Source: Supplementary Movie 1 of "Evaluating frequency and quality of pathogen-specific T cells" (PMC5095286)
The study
The authors develop a fluorescence microscopy assay of calcium in individual human CD8 T cells. The cells are packed into a monolayer on antibody-coated glass so that neighbours can present added peptide to each other, with no separate antigen-presenting cells.

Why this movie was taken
It is part of setting up the assay with T-cell clones of known specificity. The cells are 68A62, a human HIV-specific CD8 T-cell clone, loaded with Fluo-4 (green, brighter when intracellular calcium rises). The peptide ILKEPVHGV (IV9), which this clone recognises on HLA-A2, is used at 10^-4 M; a companion movie uses a peptide that the clone does not recognise. Single panel, one selected field, 10x objective; the paper says quantitative measurements were made at room temperature. Images every 30 s for about 11 min; the file has 21 frames, about 19 distinct. The exact frame of peptide addition is not stated. No clock or scale bar is visible in the frames checked.

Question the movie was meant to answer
Does intracellular calcium change in these cells when the peptide is given, and if so, in how many cells and with what time course?

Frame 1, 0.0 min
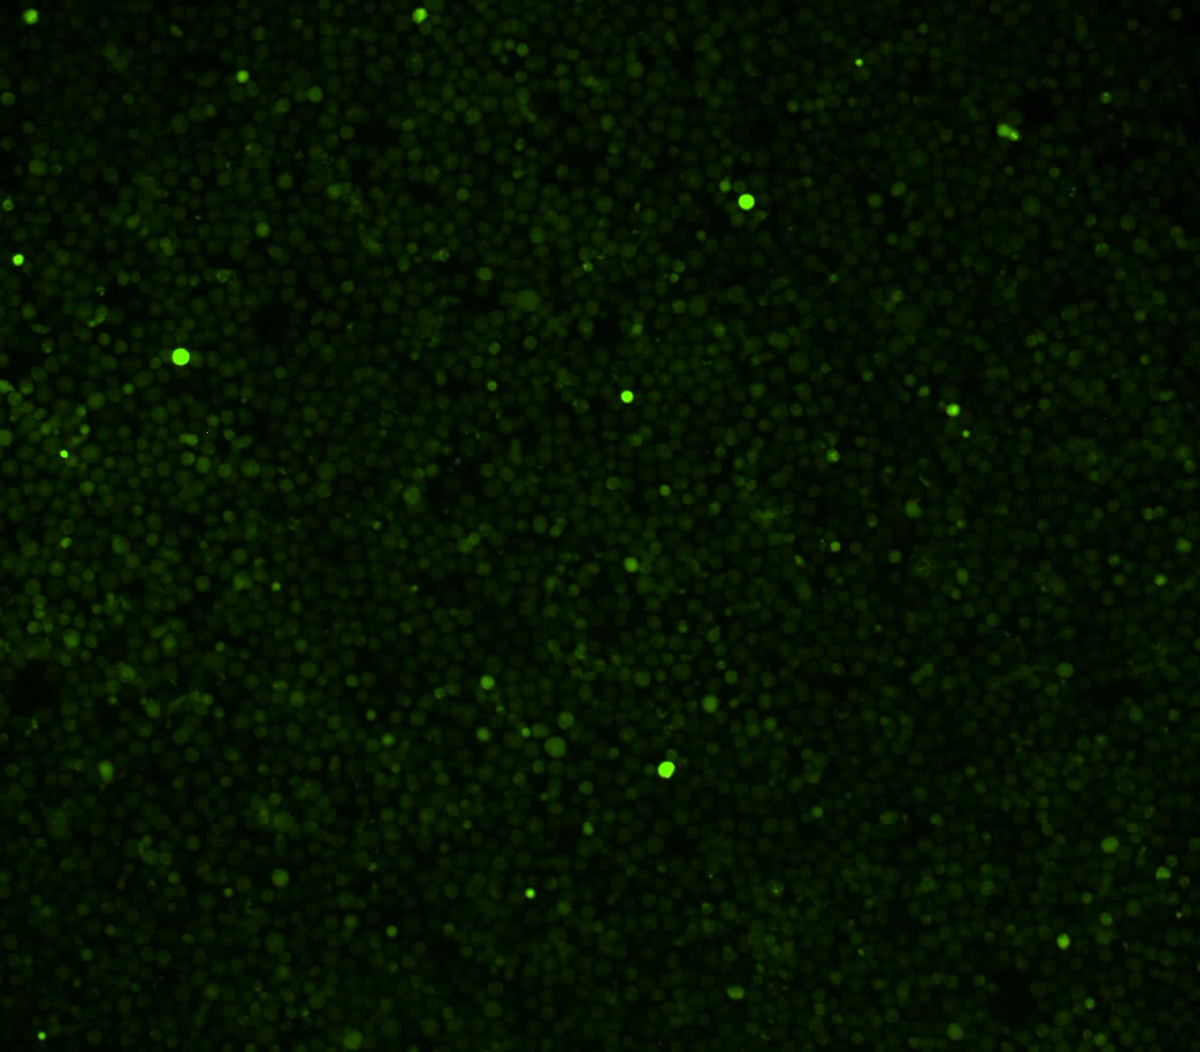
These are human CD8 T cells of a single clone, so nearly every cell should carry the same receptor, one that recognises IV9 held in HLA-A2. The cells also display HLA-A2 themselves, and in this packed layer each touches several others, so a T cell can act as both presenter and responder once peptide loads onto surface HLA. In T cells generally, receptor engagement activates Lck and ZAP-70, then PLCγ1; the IP3 it makes empties the endoplasmic reticulum of calcium, and STIM1 opens Orai1 channels to sustain entry from outside. Fluo-4 reports the resulting cytosolic rise, and the experiment asks how many cells make it, and when.

At this moment the population looks at rest: thousands of round cells lie almost shoulder to shoulder with only small gaps, and nearly all hold Fluo-4 dim, as expected when pumps keep cytosolic calcium near 100 nM. Modest differences between cells may reflect dye loading or cell thickness as much as calcium, because Fluo-4 is not ratiometric. A few scattered cells are already very bright; they could be dying cells with leaky membranes, spontaneously active cells or heavily loaded ones, and one frame cannot separate these. Their isolation, with quiet neighbours, argues against a population-wide peptide response so far.

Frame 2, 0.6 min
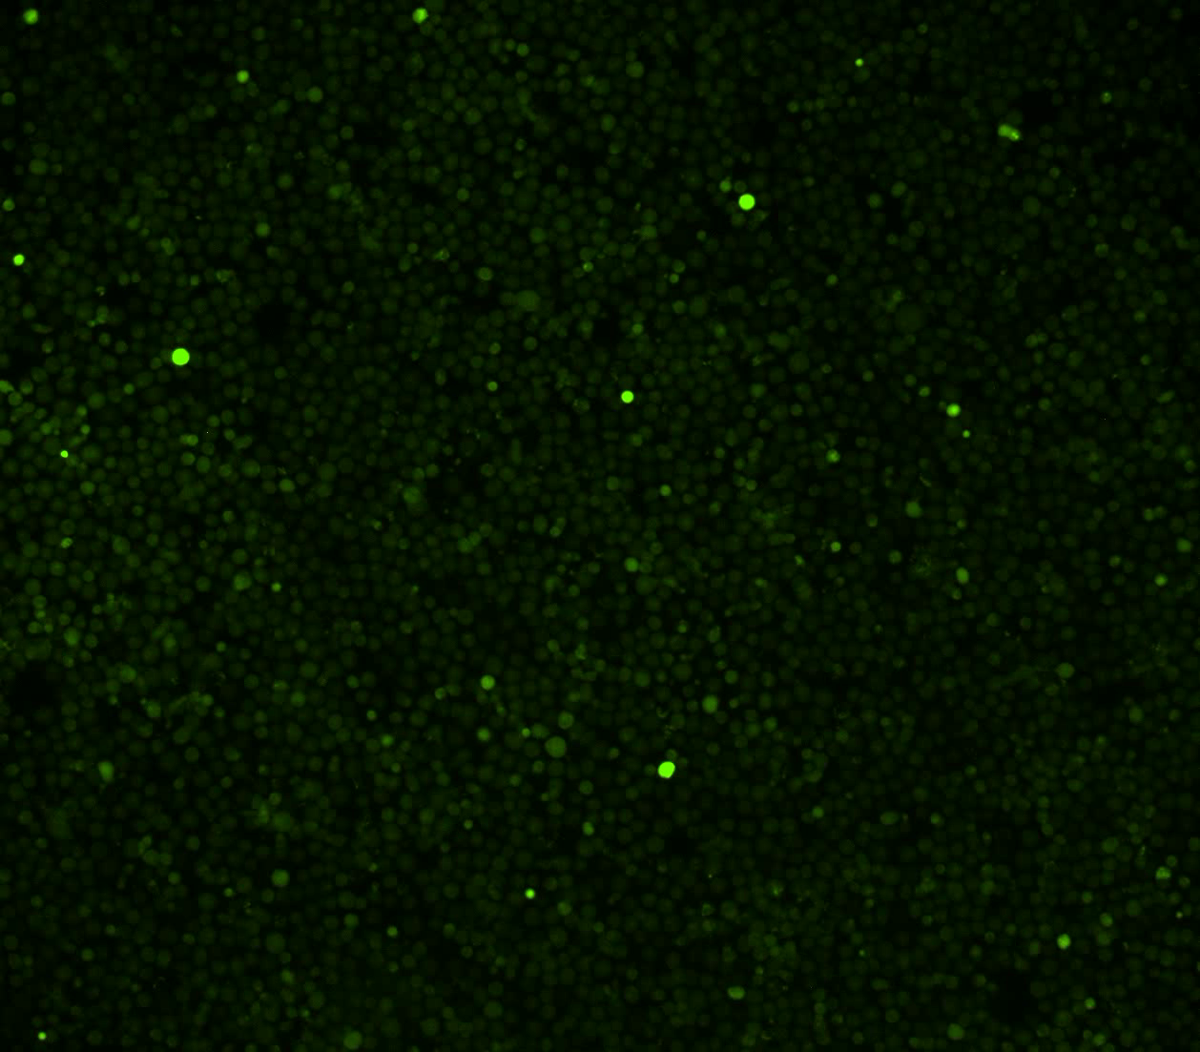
The population is still at rest: across the layer the cells keep Fluo-4 as dim as before, so the clone has not begun a shared calcium response. Either IV9 has not yet reached these cells, or too little has loaded onto HLA-A2 and engaged receptors to signal; the movie does not mark the addition.

Against this quiet background a few cells change on their own. One cell brightens clearly over about half a minute while another, elsewhere in the layer, dims, and their neighbours hold steady. Opposite changes in scattered cells fit spontaneous calcium fluctuations, perhaps brief store release followed by pump clearance, better than a stimulus reaching everyone, although two frames cannot establish a full transient.

The brightest cells hold both their position and their signal, so short spikes are a less likely explanation for them. Sustained high calcium, membrane damage or heavy dye loading all remain possible, and these cells should not be counted as peptide responders.

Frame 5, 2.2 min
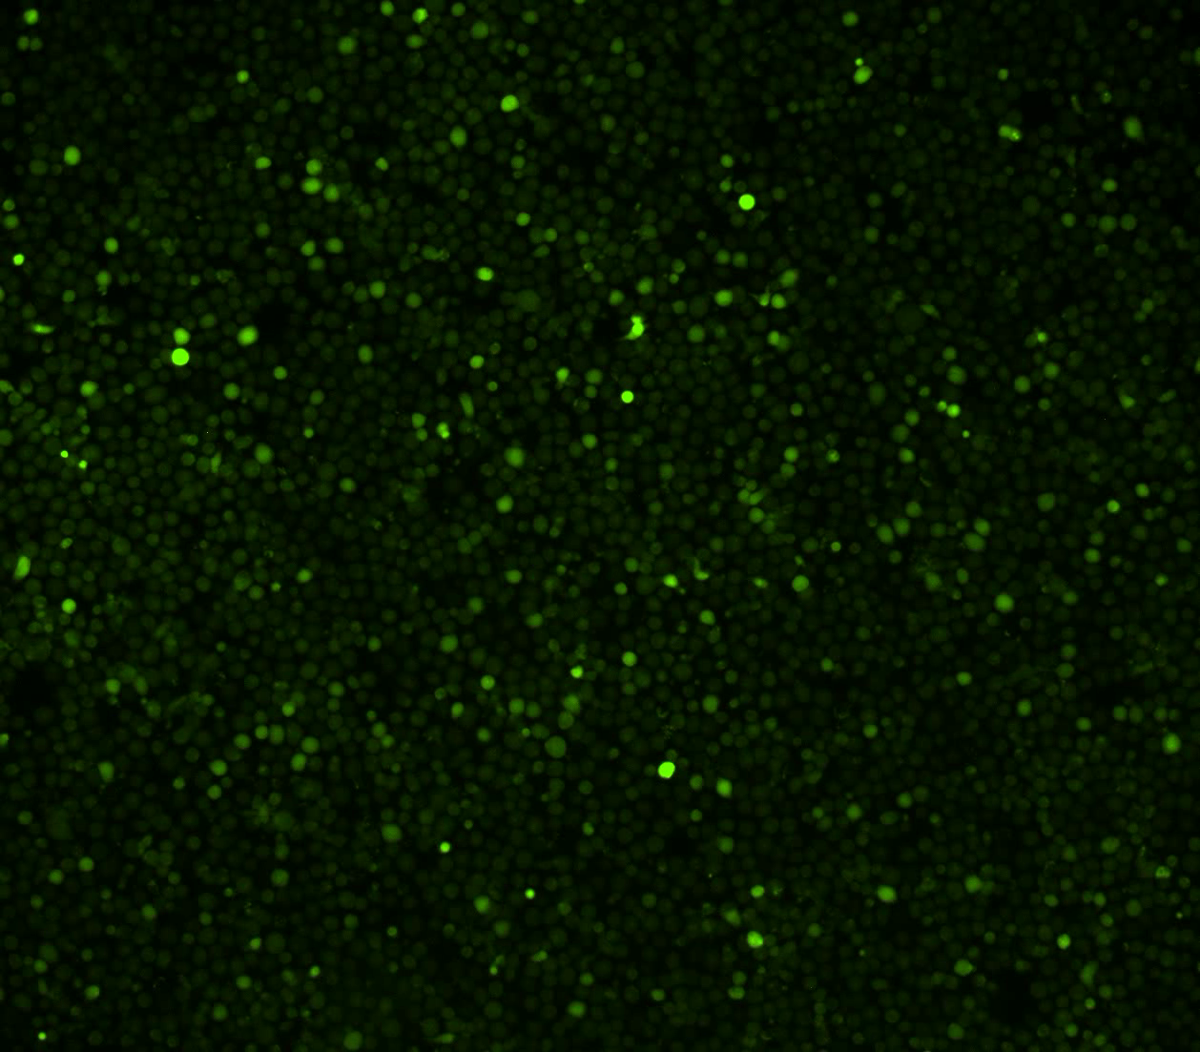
The clone has begun to respond. About ten scattered cells raise cytosolic calcium by 1.6 min and nearly all stay raised; the most striking is an elongated cell with a drawn-out tail that goes from dim to very bright in one interval. By 2.2 min about two hundred, roughly one cell in twenty, have at least doubled their Fluo-4 signal while most cells between them stay dim. IV9 has probably now loaded onto HLA-A2 and is engaging receptors, so this first step likely combines store release with early Orai1 entry. A disturbance from adding solution is a less likely cause, because the companion layer given GL9, which this clone does not recognise, shows no such wave.

Responders appear in all regions without a travelling front, often beside quiet cells. That fits dissolved peptide reaching the whole layer and each cell crossing its own threshold, rather than calcium spreading from cell to cell. Because the receptor is shared, the staggered start probably reflects differences in peptide loading, contact or signalling readiness.

One small cell, already moderately bright, flares at 1.1 min and by 1.6 min is an irregular remnant dimmer than it began. That suggests a dying cell losing its dye rather than a calcium transient. The cells bright from the start remain so and still should not be counted.

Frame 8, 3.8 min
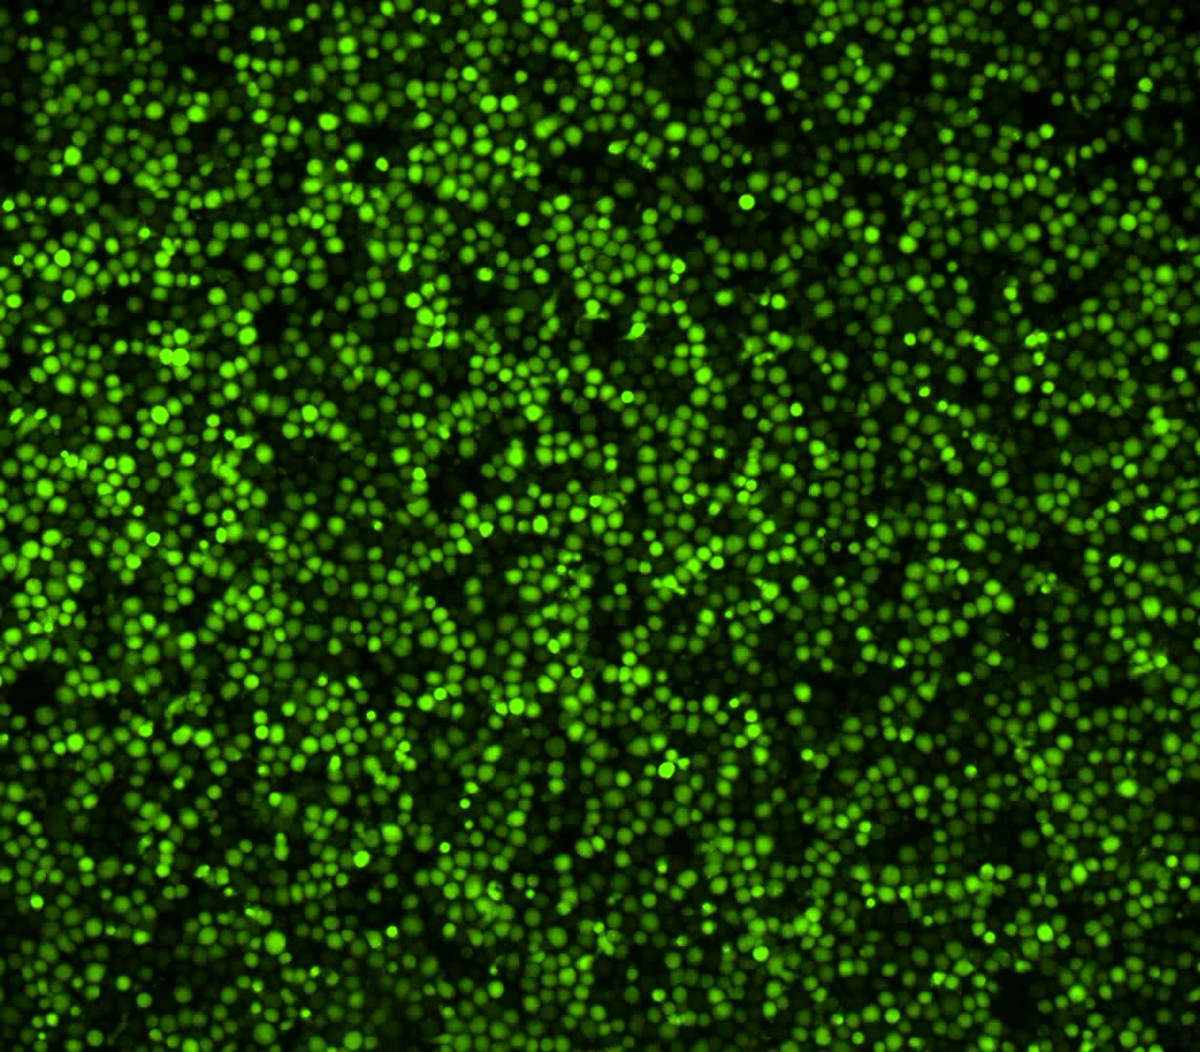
The clone has moved from scattered early responders to a population-wide calcium response: in about a minute and a half, the responding share grows from about one cell in twenty to about six in ten. Each interval recruits roughly 650 to 800 more cells, and those already bright at 2.8 min mostly climb further by 3.8 min. Such a held rise is unlike a brief spontaneous transient. It suggests that store release has passed into sustained Orai1 entry outpacing the pumps, although Fluo-4 cannot separate the two sources.

Continued recruitment also argues against a brief disturbance from adding solution, since that should peak early and fade. New responders still arise throughout the layer without a front, and a cell's start time does not follow that of its neighbours, so thresholds crossed cell by cell remain the better explanation. The remaining dim cells may be late, poorly contacted, weakly loaded with dye or unresponsive; later frames may identify the late ones.

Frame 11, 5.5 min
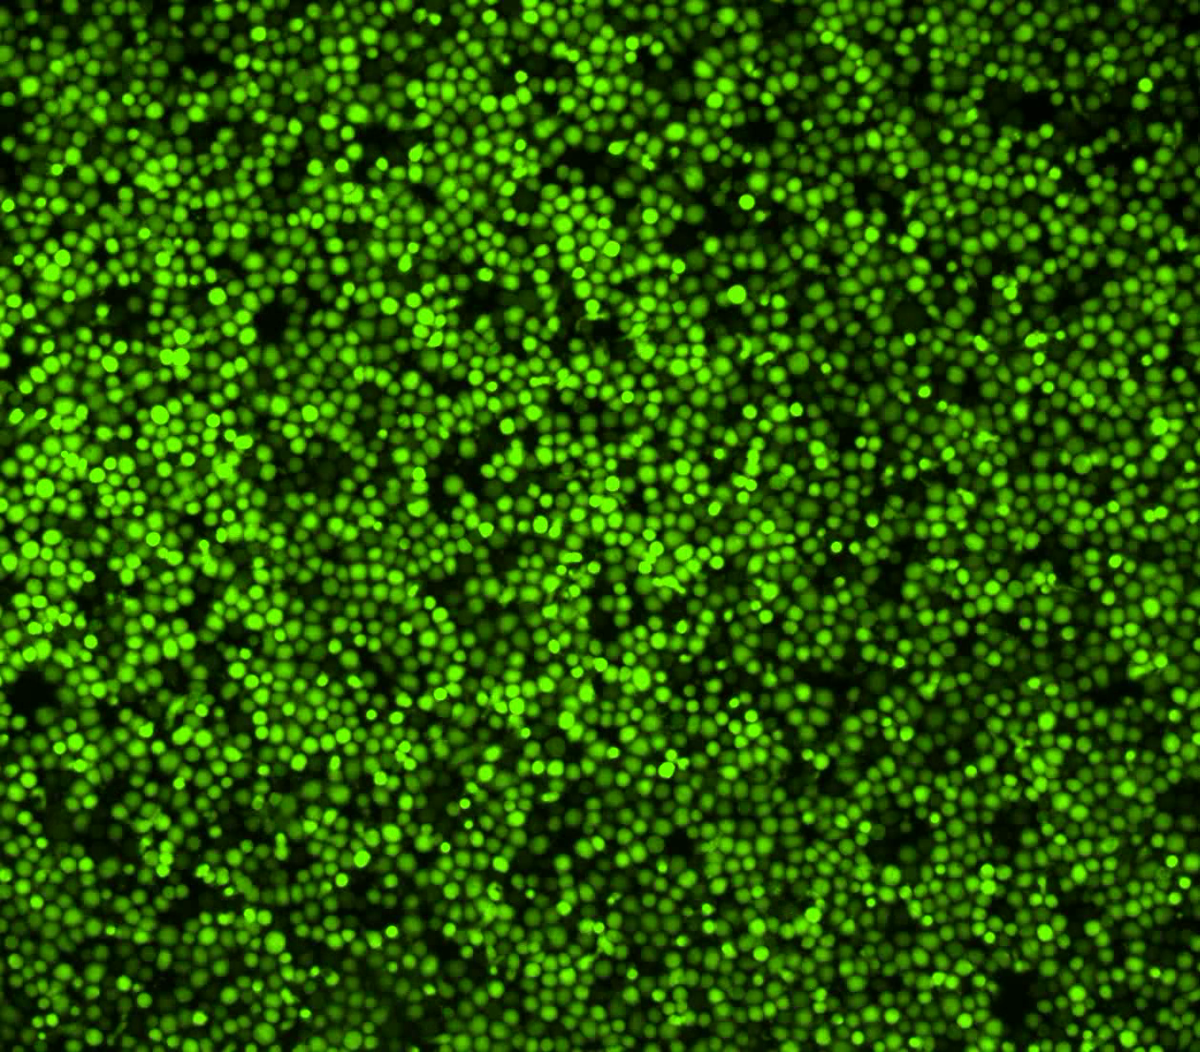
Recruitment is still filling in the layer but slowing with each interval: about 400 cells join by 4.4 min, about 200 more by 5.0 min and a little over 100 more by 5.5 min. The responding share climbs from about six in ten to about eight in ten. Cells that were barely visible at 3.8 min now fill many of the dark patches between earlier responders, so many of those dim cells were late rather than unresponsive or unloaded. A slowing of this kind is expected when most cells able to respond have already done so.

Most early responders stay bright or climb slightly while latecomers join, which fits Orai1 entry continuing to balance or exceed pump clearance. The brightest cells are near display saturation, hiding further rises.

The delay of minutes between cells with the same receptor probably reflects how soon each meets enough IV9–HLA-A2 on a neighbour, along with its own signalling threshold. A minority remain dim beside bright neighbours, and some dark patches still look like true gaps in the layer.

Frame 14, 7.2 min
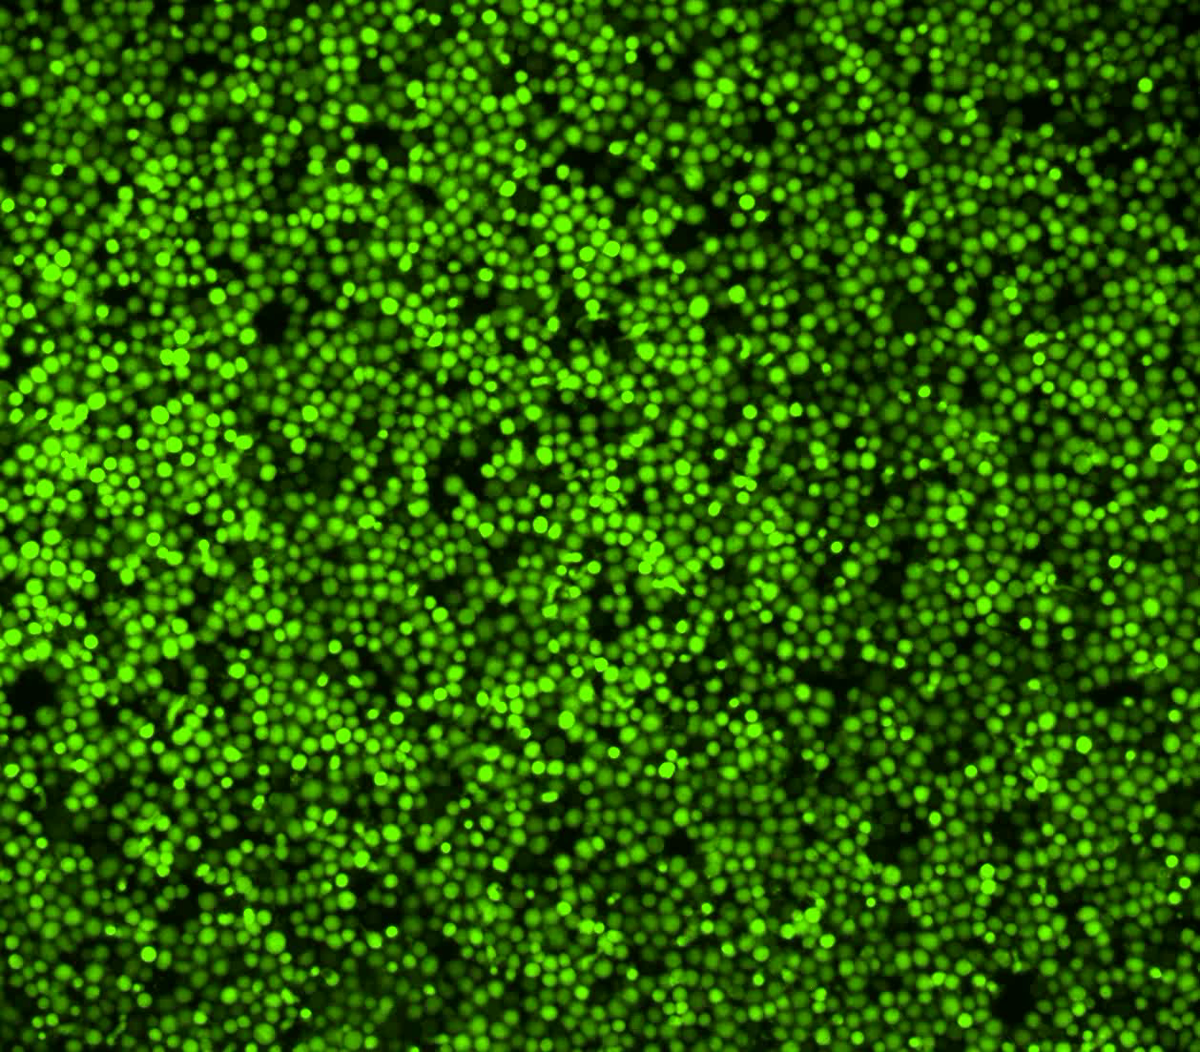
The clone is now holding its calcium response more than expanding it. Nearly all cells that had responded by 5.5 min still keep Fluo-4 at more than twice its resting level at 7.2 min, and none of the regions return to the dim starting state. Calcium entry, probably through Orai1, therefore seems roughly balanced by pump and mitochondrial clearance, with receptors presumably still finding IV9–HLA-A2 on neighbours.

The steady population hides two opposite trends. Of the cells that responded first, by 2.8 min, about a third have now dimmed by more than a tenth, while cells that joined after about 4 min are still climbing. Cells bright since before the response do not fade over these minutes, so bleaching is an unlikely cause; individual responders are probably beginning to adapt, each on its own schedule. Display saturation could hide changes in the brightest cells.

Recruitment has slowed but not stopped: scattered individuals still brighten strongly beside steady neighbours, in falling numbers from one interval to the next.

In T cells generally, calcium held up for minutes supports NFAT activation and granule release, but neither is visible here. A persistent dim minority is still unexplained.

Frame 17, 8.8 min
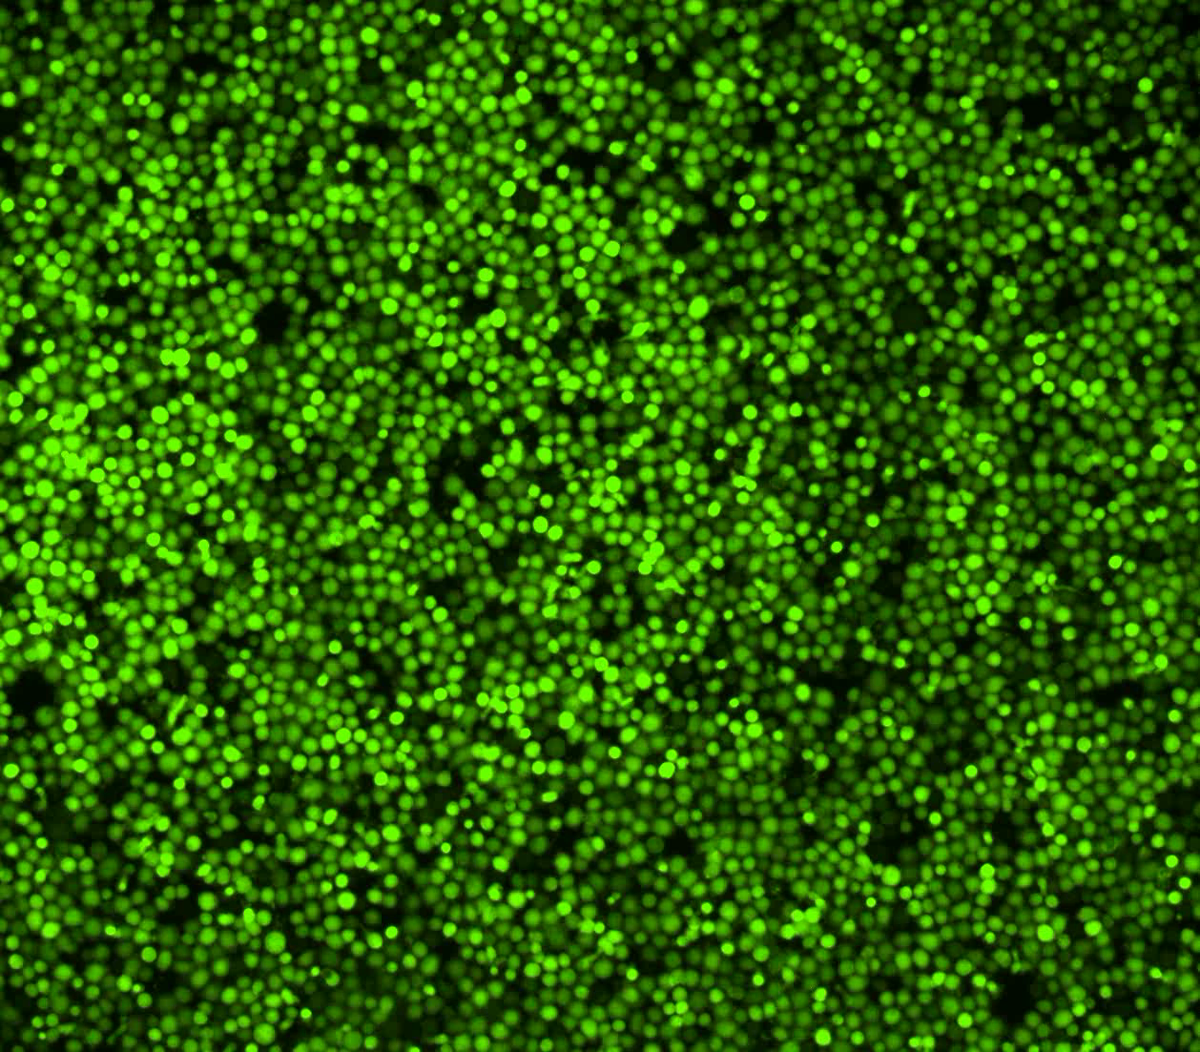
The clone still holds its calcium response, but the balance is tipping from entry toward clearance in many cells. Between 7.2 and 8.8 min the early responders lose about 6% of their Fluo-4 signal on average, more than a quarter of them by over a tenth, yet the layer as a whole barely dims because later cells are still rising. Some previously bright cells fade clearly while adjacent ones hold. Cells that were bright before the response keep nearly the same signal, so bleaching or focus drift can account for only a small part of the decline.

Known brakes that could act here include calcium-dependent inactivation of Orai1, stronger pumping by plasma-membrane calcium ATPases, and internalisation of engaged receptors; the movie cannot choose among them.

A few dozen scattered cells brighten sharply, some of them between 8.2 and 8.8 min, while their neighbours barely change. Some had stayed near their starting level until now, whereas others had already risen and faded. Cells are therefore entering or renewing the response as others decline, and the population plateau is an average of unsynchronised single-cell time courses. A dim minority remains.

